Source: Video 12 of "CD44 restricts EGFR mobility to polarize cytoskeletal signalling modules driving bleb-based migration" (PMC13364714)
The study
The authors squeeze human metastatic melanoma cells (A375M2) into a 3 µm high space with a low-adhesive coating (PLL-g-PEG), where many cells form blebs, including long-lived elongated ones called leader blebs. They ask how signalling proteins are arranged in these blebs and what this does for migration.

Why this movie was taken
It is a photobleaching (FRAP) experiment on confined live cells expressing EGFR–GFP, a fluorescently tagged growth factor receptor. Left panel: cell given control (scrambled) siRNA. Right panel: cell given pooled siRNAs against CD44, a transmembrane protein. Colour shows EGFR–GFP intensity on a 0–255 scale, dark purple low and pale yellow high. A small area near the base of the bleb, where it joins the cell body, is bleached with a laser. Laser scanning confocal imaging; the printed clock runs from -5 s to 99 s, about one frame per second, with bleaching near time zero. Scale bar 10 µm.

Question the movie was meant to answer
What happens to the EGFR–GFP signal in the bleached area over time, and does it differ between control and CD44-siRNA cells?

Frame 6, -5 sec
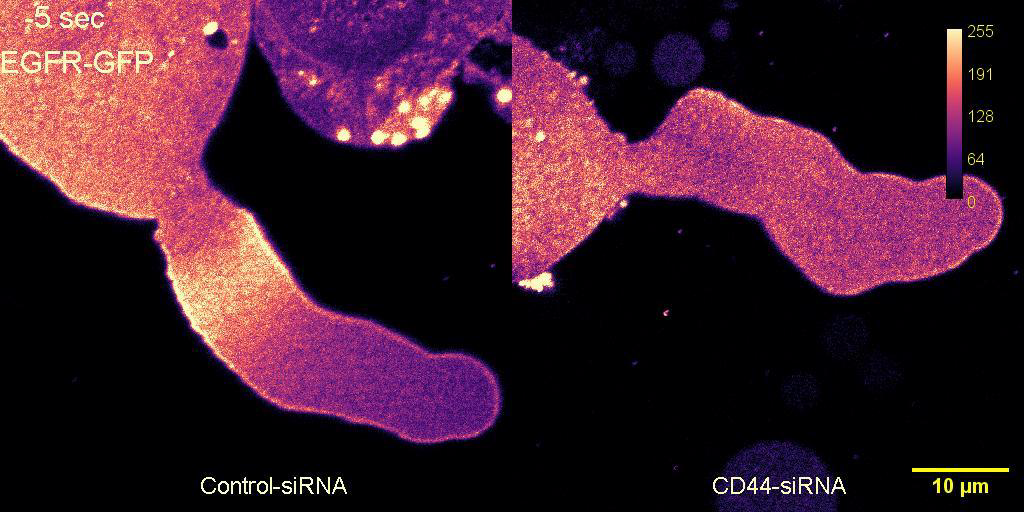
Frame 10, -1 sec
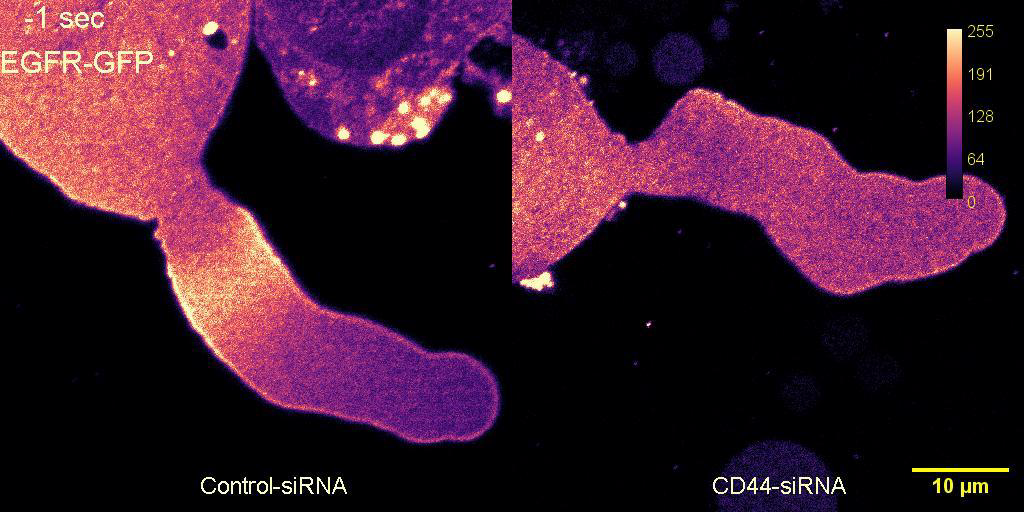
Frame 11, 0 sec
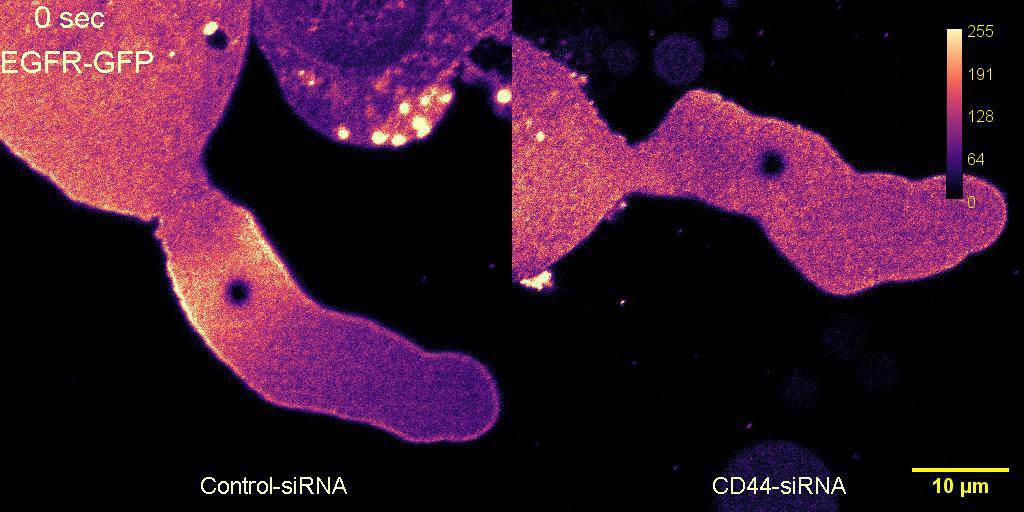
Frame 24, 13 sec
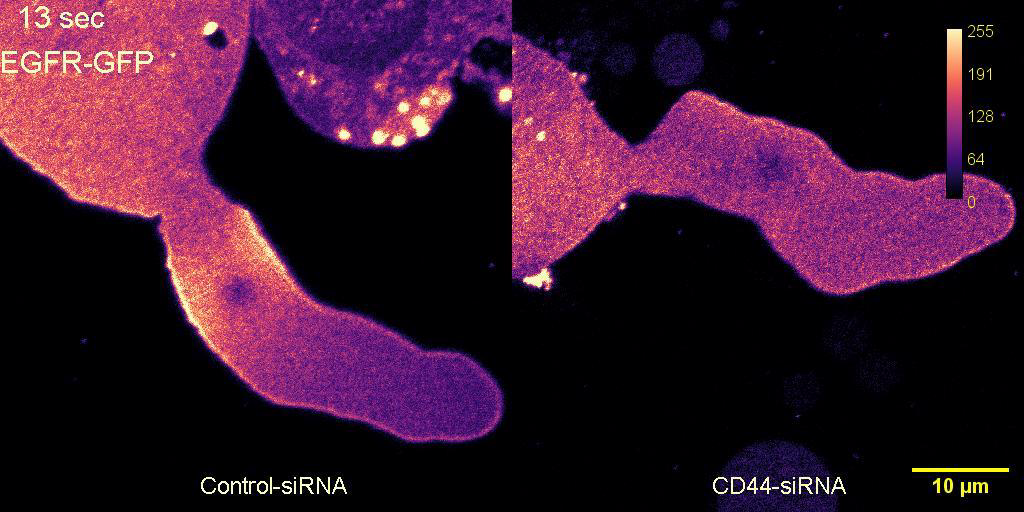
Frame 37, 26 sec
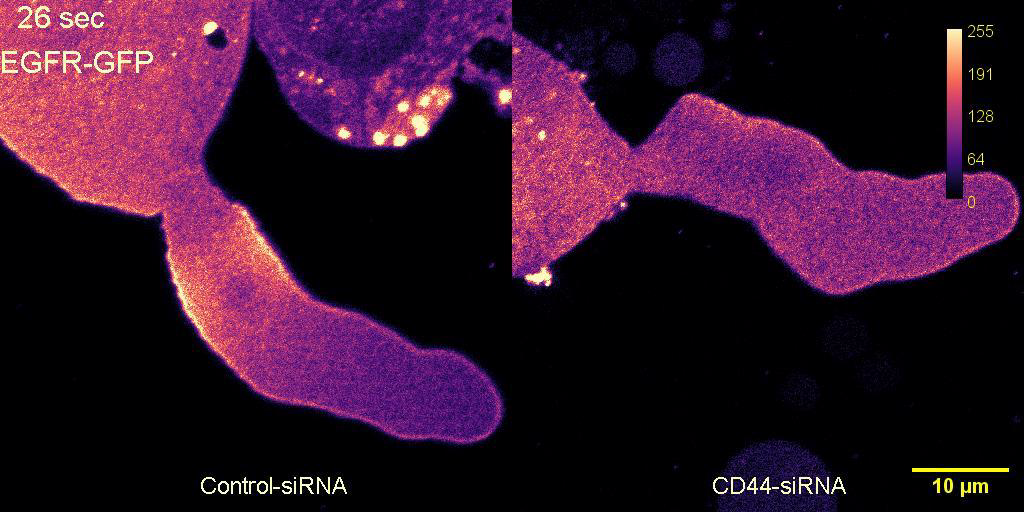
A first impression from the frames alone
A steep neck-side EGFR edge persists although receptors in the band are mobile. Seen: EGFR density drops over about 2 µm on the neck side of the band, and this edge keeps its steepness and place to 99 s, while the bleached disc inside the same band refills and widens. Follows from diffusion: at the roughly 0.035–0.04 µm²/s that describes the spot, an unsupported edge should widen to about 5 µm over the movie. Inference: something local keeps it sharp, such as a diffusion barrier at the neck, a binding zone that ends there, or receptor movement against the edge. On one flank the enriched outline begins at a kink in the bleb outline, so a cortical or shape boundary may set its position. The long taper toward the tip needs no such upkeep, so the two sides of the band probably have different explanations.

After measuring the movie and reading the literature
Receptor band keeps its neck-side edge
In one squeezed melanoma cell, the neck-side border of a bright band of growth-factor receptors stays about 3-4 µm wide for 99 seconds, although receptors inside the band are mobile enough that diffusion alone should have flattened the border to about half its slope; what keeps it is untested.

First, what is missing: no membrane marker, CD44 or ezrin was imaged in this cell, no bleach crosses the edge, and persistence was measured in 1 of 1 control cell. The cause is therefore untested.

In this confined melanoma cell the EGFR band at the bleb base ends, on the side facing the cell body, in a visible edge. The first reader saw it hold while a bleached disc in the band refilled. Measurement agrees, with corrections. After removing imaging bleaching, the edge is 3-4 µm wide, its slope falls only 12-20% by 80-99 s, and its height stays near 25-30% of body intensity. It is not fixed: in the centre it moves about 1 µm toward the body with the outline; in the right strip it hardly moves although the kink does.

Is this more persistence than diffusion allows? The disc gives about 0.035 µm²/s; the paper reports 0.023. Either predicts late slopes of 0.04-0.05 per µm; the data give 0.07-0.085. The edge spreads as if D were about 0.002. So it is maintained, or receptors are much slower there than in the disc, or the step is not receptor density.

That last rival is serious. The CAAX membrane marker in another cell falls 16% toward its neck, about half the EGFR fall here, and mean marker profiles fall at the base too. Against it as the whole cause, the outline rises from 0.82 to 1.41 across the border, at least as much as the interior, and the one CD44-siRNA cell shows no step.

Upkeep need not be exotic. A tipward drift near 0.003 µm/s would balance diffusion; the paper's stripes drift about 0.02 µm/s. Drift meeting a zone that slows or holds receptors would suffice. Yet mean CD44 is highest at the very base, and mean EGFR still falls at the base after ezrin and moesin knockdown, which do not favour a CD44/ezrin limit at this edge.

In 3 of 3 other EGFR cells the signal also falls toward the neck; widths by one common measure are 4.3-5.5, 6.9 and 9-10 µm against 3.5-4.6 here. The edge is thus the sharpest of four, not a separate kind.

The paper plots the mean fall (Fig. 2c) while its text says EGFR 'remained high at the neck'. What is left as new is small: the edge outlasts free diffusion in one cell. EGFR with CD44, p-ERM and a membrane marker in the same cell, and bleaching one side of the edge, would decide.

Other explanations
1. Less membrane or thinner cell at the neck: about 25% as main cause, and probably a part. For: CAAX falls 16% toward the neck (1 cell), against 26-34% for EGFR here and 21% in video 8; mean GPI and CAAX profiles also fall at the base (Fig. 4i); the neck is dimmer than the cell body. A static thickness step would persist without upkeep. Against: the CAAX fall is about half the EGFR fall here; the outline rises at least as much as the interior; no step in the CD44-siRNA cell. Not excluded.
2. True diffusion barrier at the neck, such as a septin ring: about 10%. For: sharp edge near an outline kink, slow effective spread. Against: the edge lies on the bleb side of the constriction; a barrier alone does not make a peak above both body and neck.
3. Display, saturation or imaging-bleach artefact: about 5%. Against: checks.
4. Plain slow diffusion at the disc's rate: not supported; D from 0.005 to 0.035 all give late slopes lower than observed (0.064/0.076 at 0.005).

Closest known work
PMC13364714 (source, opened) is nearest: same receptor and blebs, mean fall of EGFR at the base already plotted, reduced mobility and tipward flow proposed. Left as new: the neck-side edge lasts 99 s at 1.6-2.0 times the slope free diffusion allows, in one cell. PMC8253594 (opened): myosin and cofilin-1 concentrate at leader bleb necks in A375-M2 and actin is taken apart there; no membrane receptor edge in the passages read. PMC7548125 (abstract only): CD44-spectrin picket fence alters bystander membrane molecules in endothelium. PMC4262254 (abstract only): septin barrier at dendritic spine necks.

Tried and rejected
My first draft said the steep edge was 0 of 3 elsewhere and that others show 7-12 µm ramps; that was read by eye, and the common measure contradicts it for video 11. It also put the CAAX fall at 10%; the measure gives 16%. 'Keeps its place' rejected. Sigmoid fits unstable. First simulation omitted the bleached disc from its mask, repaired. Gaussian spot fit underestimates widening. CD44-GFP neck dip unused: the strip includes background at the constriction.

